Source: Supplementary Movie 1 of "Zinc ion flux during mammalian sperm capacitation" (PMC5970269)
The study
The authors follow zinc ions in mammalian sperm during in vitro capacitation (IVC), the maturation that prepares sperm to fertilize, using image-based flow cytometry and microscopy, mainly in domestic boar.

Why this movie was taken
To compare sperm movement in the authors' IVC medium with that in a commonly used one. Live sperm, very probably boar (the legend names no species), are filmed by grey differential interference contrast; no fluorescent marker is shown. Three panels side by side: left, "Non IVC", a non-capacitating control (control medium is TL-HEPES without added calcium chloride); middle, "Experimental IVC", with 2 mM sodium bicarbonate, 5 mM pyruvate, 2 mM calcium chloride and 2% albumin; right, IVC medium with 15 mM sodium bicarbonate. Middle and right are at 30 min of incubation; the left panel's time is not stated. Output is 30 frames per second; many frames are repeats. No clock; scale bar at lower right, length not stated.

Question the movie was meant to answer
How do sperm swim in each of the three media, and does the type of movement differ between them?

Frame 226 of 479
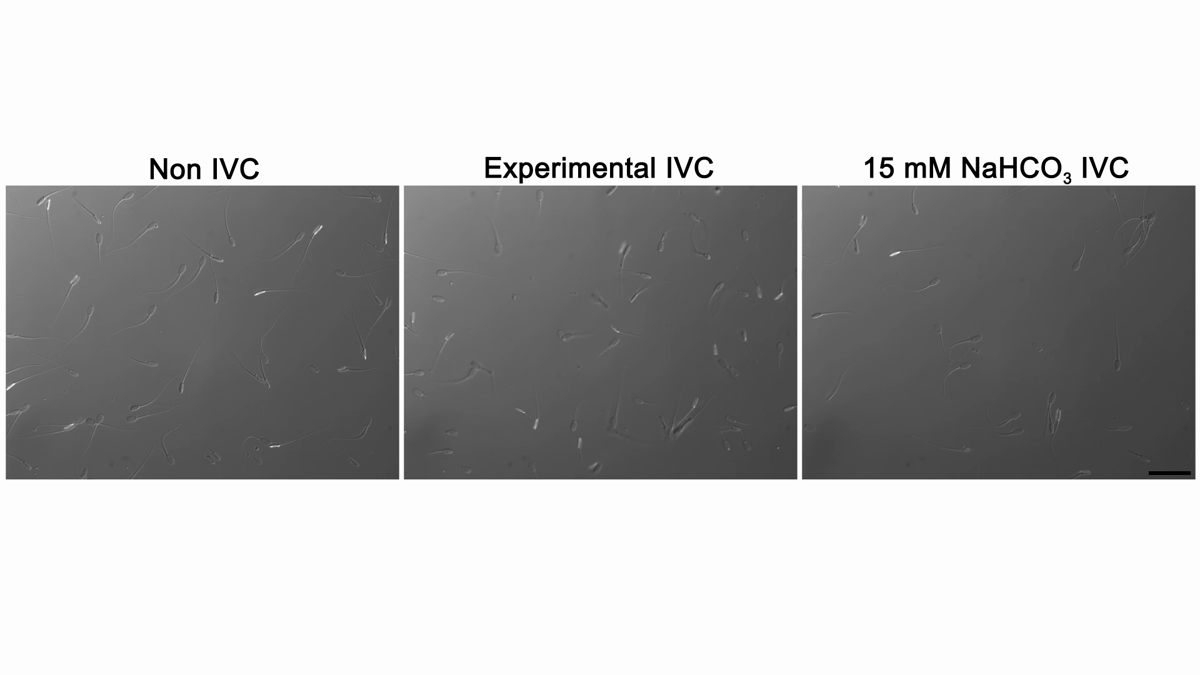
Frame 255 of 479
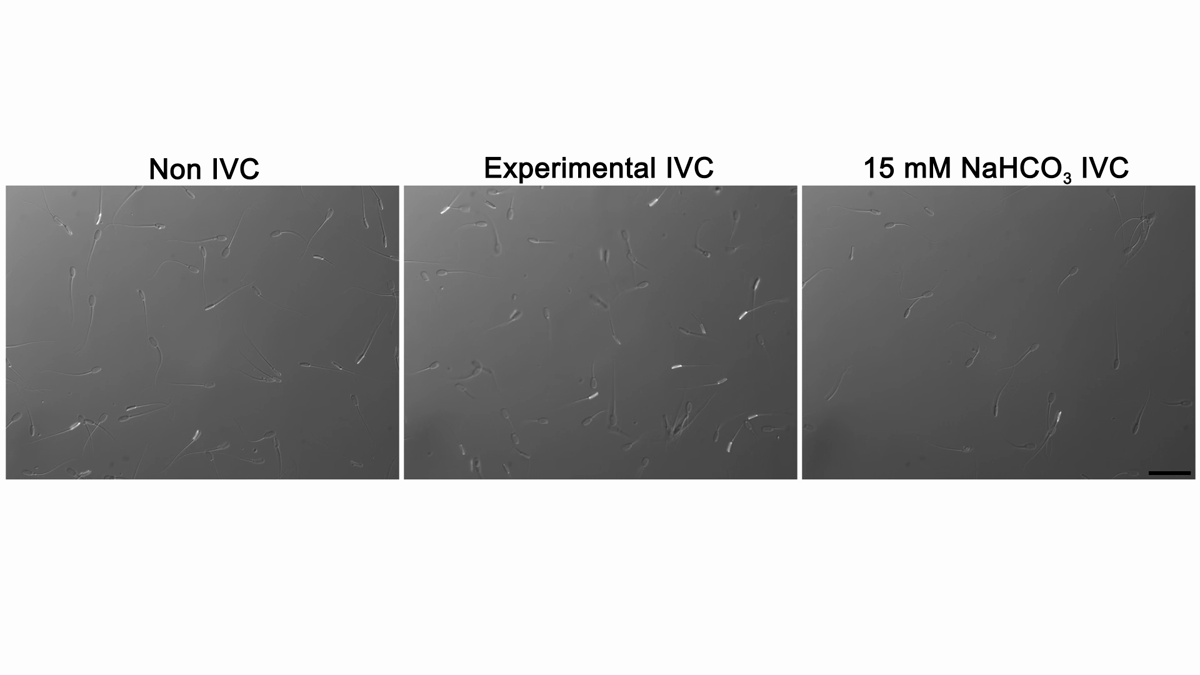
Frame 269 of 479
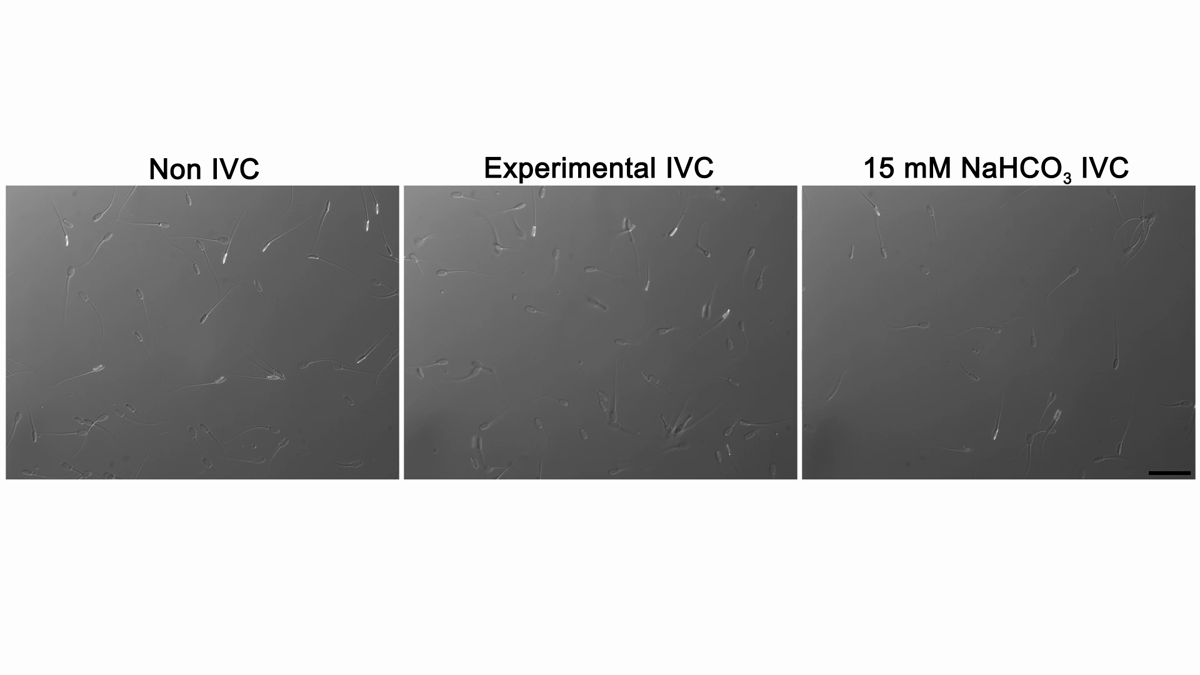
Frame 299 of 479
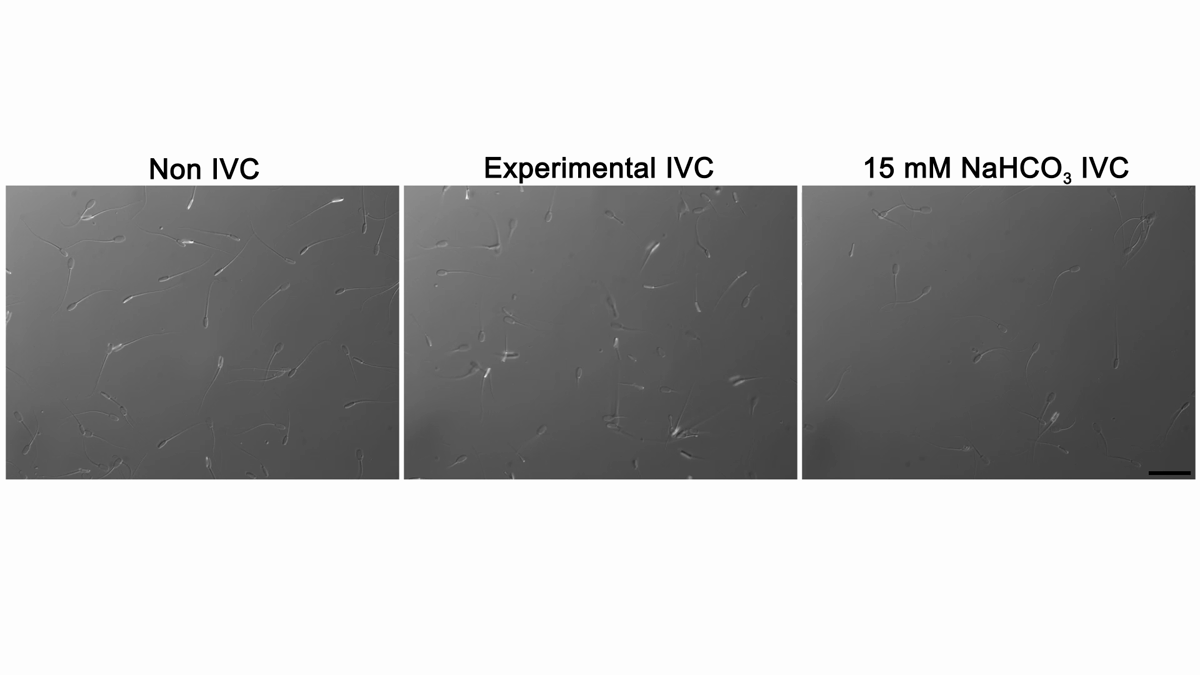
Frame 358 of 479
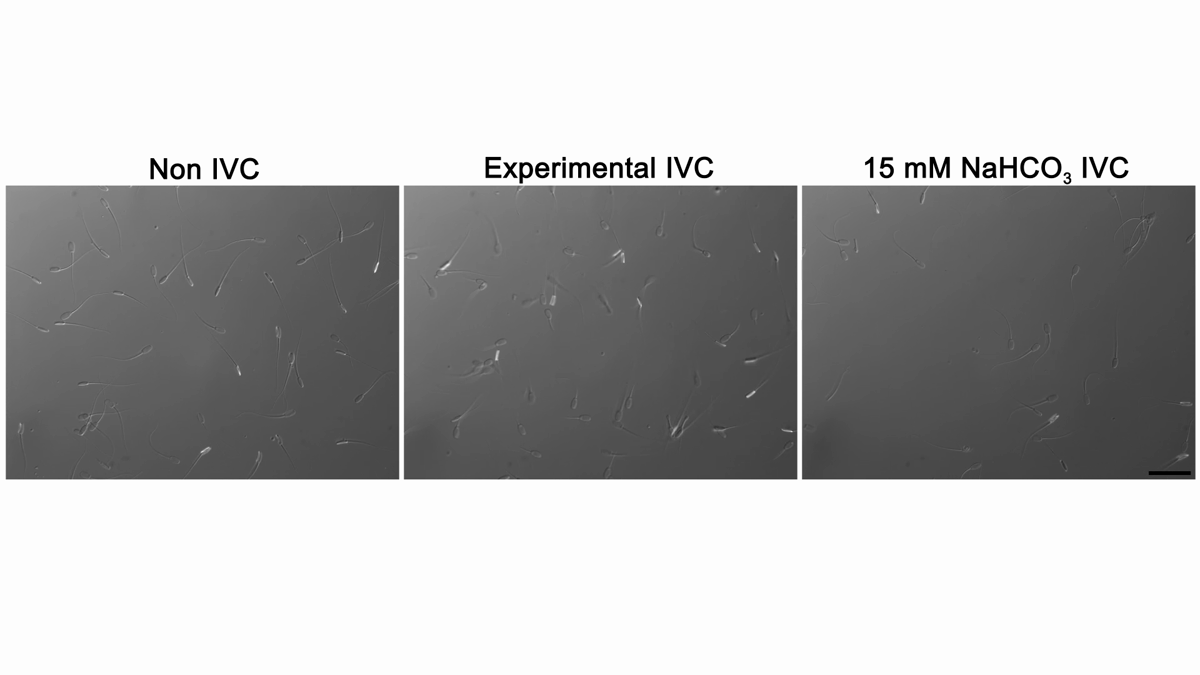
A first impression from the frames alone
A small bundle of control sperm appears to assemble, turn together through about half a circle, then loosen. The notes mention only a bundle that keeps its place. In the contact sheets, cells meet head-end down in a V (178-205). More parallel tails appear, with heads pointing sideways (226-287). The common heading then swings obliquely up (315-328) and nearly straight up (342-356), and by 358 the outlines are separating. That would be about half a turn in roughly 6 s of playback at an almost fixed place, with parallel alignment. Sperm in other species are known to associate or align. Here it happens without capacitating medium. Inference: cells held at a shared spot align hydrodynamically or sterically, and their summed uneven beats turn the whole group. Membership could change, so cells replacing one another at a sticky spot may mimic a rigid rotation.

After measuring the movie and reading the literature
Two sperm stick together and turn in unison
In one field of non-capacitated sperm (very probably boar), two cells touch heads, stay together for about eight seconds of playback and turn well over half a circle while two others join or pass, but only one of four other contact groups inspected showed anything similar.

Three things limit this result. It rests on one fully followed group; the test of other contacts mostly failed; and the tests of cause cannot be run on this file, because the tail beat is not resolved and only one focal plane was filmed.

What is seen is clear. Two control sperm, P and Q, touch heads near frame 158 and stay together until about 397, eight seconds of playback. A third cell, C, lies parallel from about 229 and breaks away at 294-299. A fourth, D, meets the group head-on near 285 and slides past. The loosening the reader placed at 358 is C and D moving off. P turns counterclockwise by 255 degrees between frames 173 and 391, at 35 degrees per second; Q turns at 26 until it merges with P at 317. The angle between them falls from 55 to under 20 degrees, so they align without locking. Their contact point drifts by about 50 pixels, so this is not a fixed spot where unrelated cells swap.

The reader suggested that summed beats turn the group. In 4 of 4 cells here the turn is counterclockwise, and D keeps it while pointing the other way. Rates of 20-37 degrees per second lie within those of lone control cells. I therefore prefer individual curvature plus adhesion, at about 60%. Much speaks against certainty. Lone cells outside the group lean counterclockwise only 16 to 7, P = 0.09, with some tracking errors; slow tracks lean the other way. Before contact, Q turned at 83 degrees per second and P had no net turn. So a group torque stays possible at about 20%. Adhesion and surface circling are both inferred.

I then looked at four other head-contact groups in the same panel, chosen by eye. One closed from a V into a near-parallel pair and turned counterclockwise. In two, one member turned clockwise and no joint turn followed. One was too crowded to read. Contact therefore does not generally lead to joint turning.

The source paper uses the movie only for hyperactivation; its text, peer review and the supplementary figure comparing these media do not describe this. The nearest paper I opened reports head-joined bull bundles favoured without capacitation, and mentions strong bundling in fresh boar semen. Boar head-to-head agglutination is called well described, and exchanging, aligned clusters are known in bull sperm in viscoelastic fluid. What remains is a followed example of meeting, aligning, turning and release: a new case of a known kind, of modest interest. No other movie has a control field in which to repeat it.

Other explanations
1) Group torque from summed or synchronised uneven beats (the reader's inference): about 20%. For: P began its steady turn only after contact. Against: the group is not faster than lone cells and the antiparallel D turns at a similar rate. Needs beat-resolved imaging; cannot be run here.
2) Mechanical pushing: D and C lever the pair round on contact: about 8%. For: both touch it. Against: P turned before either arrived (218 deg at 173 to 272 at 211).
3) Cells replacing one another at a sticky spot: about 4%. Against: P and Q are followed image by image and the contact drifts about 50 px. True only of C and D.
4) Local swirl: about 5%. Against: a small particle next to the group stays near (254,369) in frames 122-391. Another loose particle lower in the field does shift by several pixels among cells, so local flow is not fully excluded.
5) Chance overlap in projection, or repeated/spliced frames: about 3% together. Against: about 8 s of contact and smooth heading change over distinct images.

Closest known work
Nearest, opened: PMC9591104, bull sperm joined at the heads in bundles, over 80% pairs, sometimes beating in step, more without capacitation, fewer with albumin; authors also note 'strong sperm bundling in fresh boar semen'. Same: small, motile, head-joined groups in medium without albumin. Differs: bull; keyword search found no description of turning or of members leaving.
PMC7463926 (opened by keyword): head-to-head agglutination, called well described in boar and confirmed in boar in a capacitation medium; no hit on rotation.
PMC5466690 (opened by keyword): aligned bull clusters that exchange members, unbound, in viscoelastic fluid; transient pairs rare in Newtonian fluid.
Abstracts only: PMC9535079, dynamic bull clusters; PMC4354980, circular paths and transient attachments in mouse sperm; PMC8249298, asymmetric planar beat gives circular paths.
Left as new: only the followed sequence meet, align, turn, exchange, release, in one group.

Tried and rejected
First crops missed the site because I misread panel bounds. Structure-tensor orientation gave control medians near zero overall (0.3 deg/s; 28 deg/s for the faster cells), failing on visibly turning cells through shading and unwrapping, and was dropped. Tail-direction tracking switches cells at crossings (overlays), so it is only a rough background; its slow tracks lean clockwise (8 counterclockwise v 14 clockwise of 22 with under 3 px/s forward motion). The claim that contact generally leads to joint turning was tested on other contacts and not upheld: 1 of 4. IVC panels gave no consistent sense of turning and were not pursued. Could not be run: beat-resolved imaging, second glass surface, albumin-coated glass, real turning rates (acquisition rate and scale-bar length not stated).

